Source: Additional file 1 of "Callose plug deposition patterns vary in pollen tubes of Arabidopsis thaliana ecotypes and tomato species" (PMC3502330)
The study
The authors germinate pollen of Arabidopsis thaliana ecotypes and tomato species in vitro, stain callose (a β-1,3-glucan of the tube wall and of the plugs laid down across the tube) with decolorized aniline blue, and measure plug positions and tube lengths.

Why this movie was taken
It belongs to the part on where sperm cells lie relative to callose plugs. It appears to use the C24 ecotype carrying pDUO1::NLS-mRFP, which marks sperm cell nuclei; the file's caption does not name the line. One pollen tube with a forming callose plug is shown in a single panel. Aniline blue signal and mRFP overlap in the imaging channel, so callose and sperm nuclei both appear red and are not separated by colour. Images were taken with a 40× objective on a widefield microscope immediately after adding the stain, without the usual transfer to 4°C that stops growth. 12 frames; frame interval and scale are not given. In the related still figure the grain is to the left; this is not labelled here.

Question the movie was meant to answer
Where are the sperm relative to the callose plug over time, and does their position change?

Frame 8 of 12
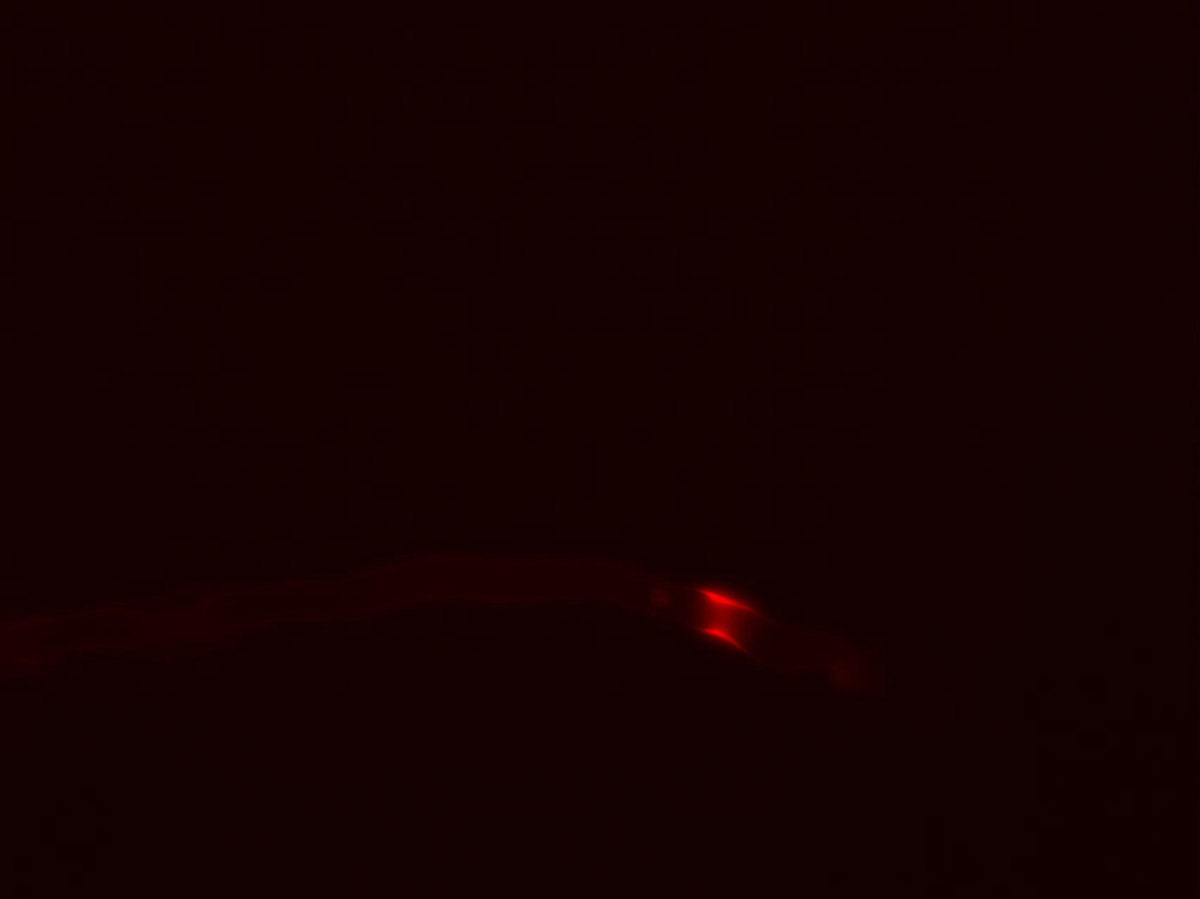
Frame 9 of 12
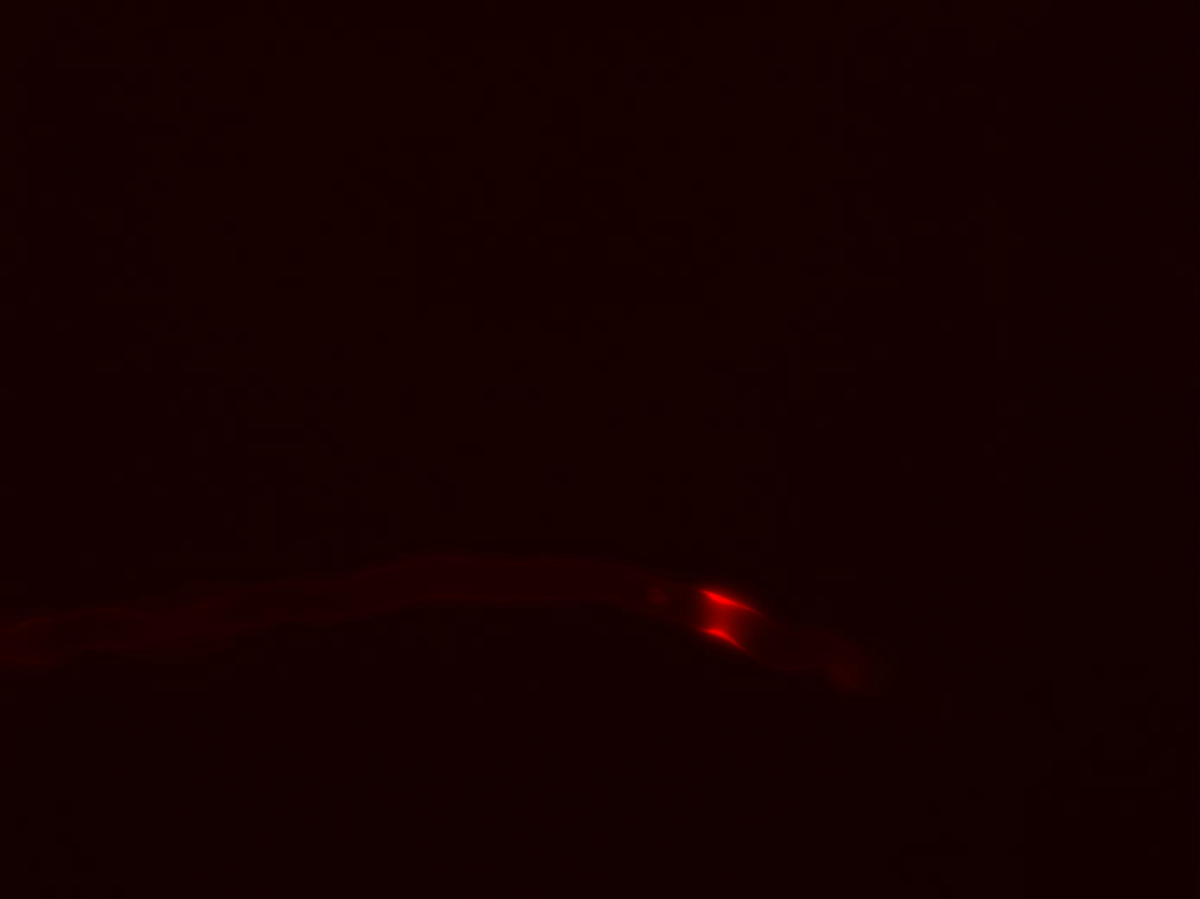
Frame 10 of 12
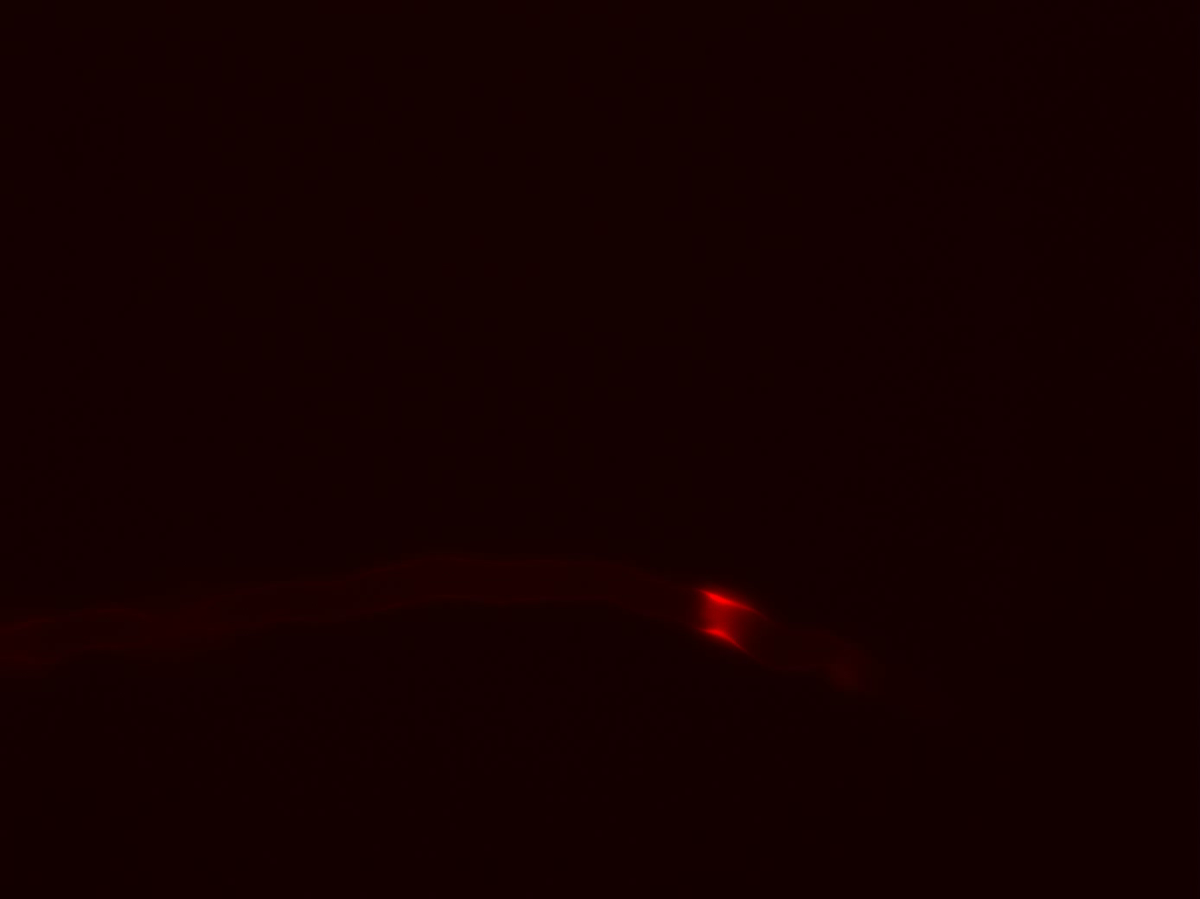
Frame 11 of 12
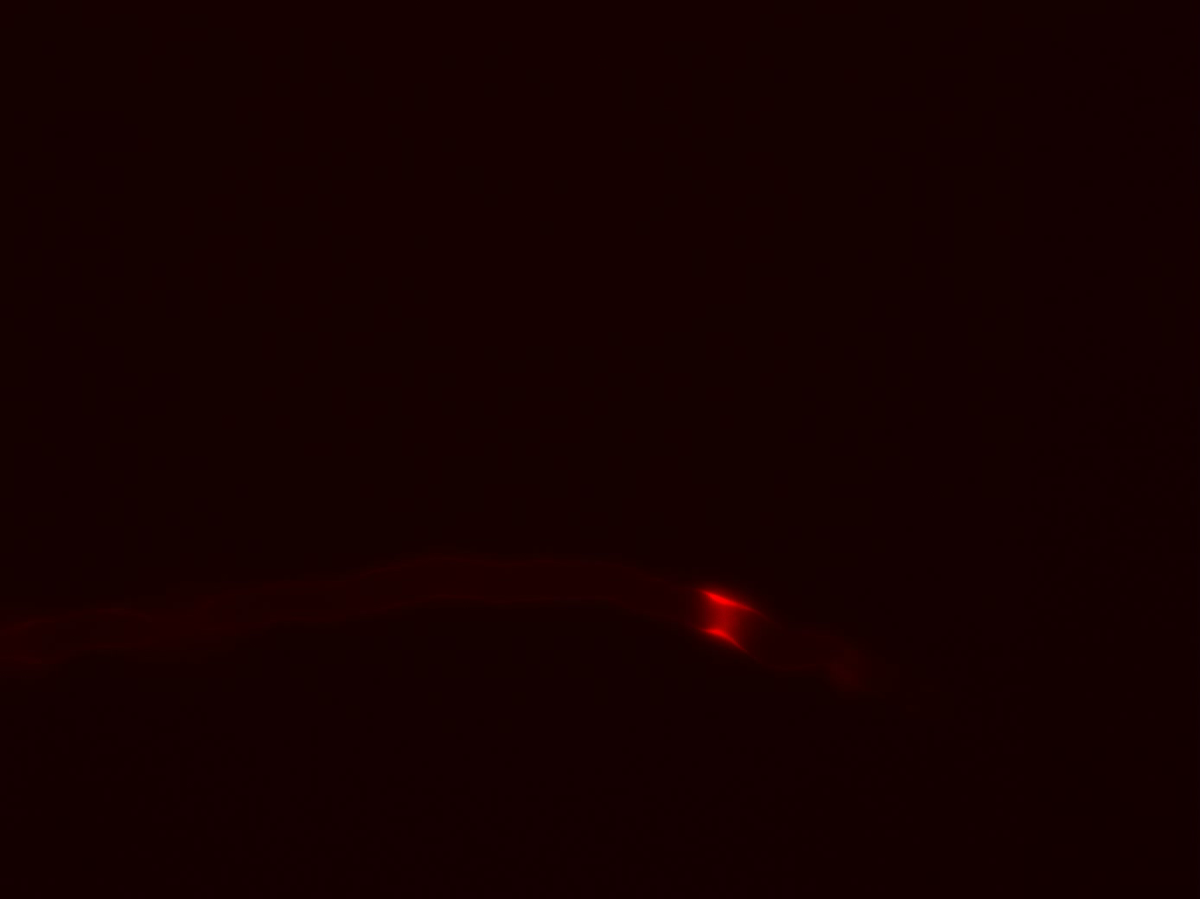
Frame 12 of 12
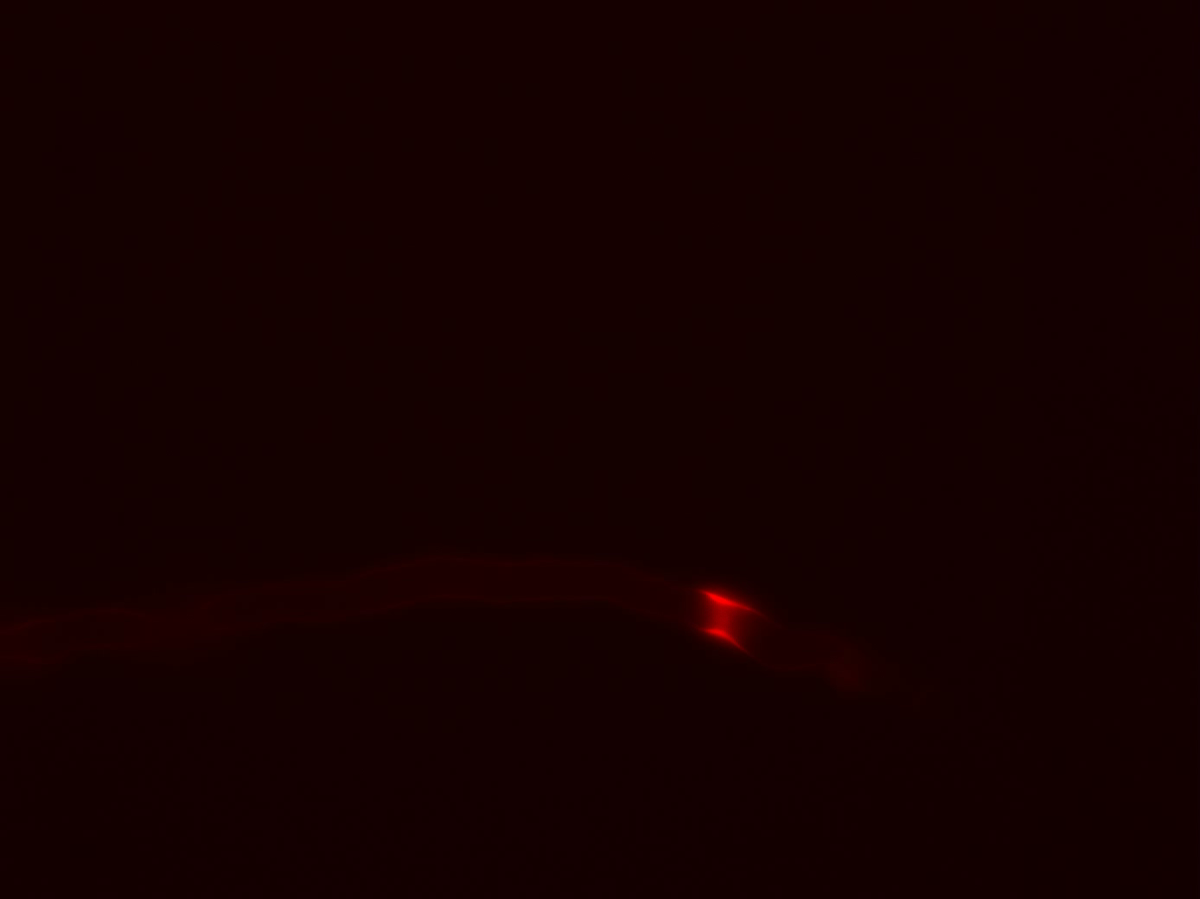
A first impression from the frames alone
A putative sperm nucleus very probably enters a partly built callose plug and shuttles inside it. Seen: the compact body behind the collar is gone in frame 10, and extra signal of similar size and brightness appears between the wedges. That signal lies deeper in frame 11 and slightly back in frame 12, while the wedges hold still. Newly laid wall callose should stay where it was deposited, so moving cargo explains this better. Inference: the plug is still permeable to nucleus-sized cargo, and a sperm could be caught in a closing plug or pass through late. No separate body emerges on the tip side, so passage is not shown.

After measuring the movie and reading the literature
Sperm-like body enters a half-built pollen tube plug
In the one pollen tube filmed, a small glowing body, probably sperm, moves into the still-open centre of a forming callose plug, an event the authors already describe, but the film stops before the body comes out.

Some tests cannot be made from this file: it has one colour channel, no depth, no time scale and one tube. So the body's identity and the cause of its movement are untested, and no exit from the plug was found.

Pollen tubes seal off their older parts with callose plugs, and sperm must be on the tip side when a plug closes. Here the plug is still a ring, seen edge-on as two bright wedges.

In 1 of 1 tube, a compact body comes up to the plug in frames 1-3, backs away over frames 4-9, and then leaves the grain side. In frame 10 a spot of the same peak brightness appears between the wedges, at axis position 93.5; it is at 112.6 in frame 11 and 107.1 in frame 12. Light at the plug's mouth rises and falls again (70.7, 96.3, 68.3), which laid-down callose should not do. The same detector on earlier body-free plug frames gives at most 8.8 grey between neighbours and 15.5 over three frames, with integrals up to 1962, against 3864-6674 here. A body pasted into earlier plug frames is recovered with an error of about 0.5-1.2 px (largest 3.8), so the single backward step of 5.5-7.6 px is probably real. It is still one step, and 'shuttles' claims too much.

Some measurements are unfavourable. Frame 10 has an encoder-like step and total light is not conserved. The wedges dim and plug-edge sharpness falls during the movie, so focus or bleaching is changing. A body defocused on the grain side should still show at moderate blur and does not. I put entry at 0.92.

That the body is sperm is an inference (0.8) from the marker line and Figure 6. Figure 6 shows two separate nuclei, whereas this movie shows one two-lobed body. 'Permeable plug' is also more than needed: the gap at half height is 21-25 px and the body is 15-16 px across. Late passage and trapping were not seen.

The source paper already says, citing this file and Figure 6C, that sperm pass through callose plugs, and it cites older tobacco work on squeezing and trapping. The nearest other opened paper, PMC7921805, establishes back-and-forth sperm runs in Arabidopsis tubes but does not analyse plugs. What is left is one track with reversals, and the note that this particular file shows entry only, while the text speaks of passage. Replicate tubes in two colours, at a known interval, would be needed to learn more.

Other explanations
New callose in the opening, alone: 0.03. For: slow tipward drift of plug light gives up to 15.5 grey and integral 1962 over three frames. Against: single-frame change without a body is at most 8.8 and 114, light at axis 90 rises and leaves again, and the body vanishes in the same frame. Some contribution to the large frame 11 integral is likely.
Focus step with the body left on the grain side: 0.03. For: wedge dimming, falling plug-edge sharpness, tip-neck dip in frame 10. Against: a blurred body of sigma 6, 10 or 15 px would give 13.9, 7.6 or 4.0 grey and at most 3.25 is found. Still heavier blur is not excluded, but would not explain the compact moving excess.
Encoder artefact: 0.02. Frame 10 is unclean, but frames 11-12 keep the displaced spot.
Body is not sperm (stained vesicle or other organelle): 0.2. This concerns identity, not entry, and cannot be excluded in one channel.

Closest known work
Nearest: PMC3502330 (source, opened): same file and same conclusion in text and Figure 6C. Left over: one track with reversals and no exit. The tobacco report it cites was not opened.
PMC7921805 (opened): Arabidopsis sperm in growing tubes make forward runs, backward runs and pauses in all observed pollen. A search of that paper for callose or plug found only a reference title, so plugs are not analysed there.
PMC8062503 (opened): in wit1/2 SC-cal mutants immotile sperm and vegetative nuclei are sealed behind the first plug; trapping, in mutants, not entry into a forming plug.
PMC9729840 (opened): the same in further mutants.
PMC1274334 (opened): cals5-3 tubes without callose plugs still deliver sperm; no sperm imaging at plugs in the passages read.
PMC11211427 (opened): forward and backward vegetative nucleus motion; cites Laitiainen 2002, whose title says generative cell movement is independent of callose plug synthesis (not opened).

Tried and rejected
Came out against or limited the first reading: no exit on the tip side (at most 3.0 grey against 23 for an injected body; my earlier search had left out the area beside the plug, now covered); wedges dim and drift; flux not conserved in frame 10; lag-3 wall drift reaches 15.5 grey; two lobes found in frames 1-6 and 8, three in 7, one in 9 and 10, unreliable in 11-12, so one or two nuclei is open.
Corrected from my first draft: sharpness is not simply unchanged; the backward reversals are known from tubes where plugs were not analysed, not from plug-free tubes; searches numbered six, and returned no other openly licensed time-lapse of sperm in a forming plug.
Cannot be run here: two-channel, z-stack, known interval, replicate tubes.

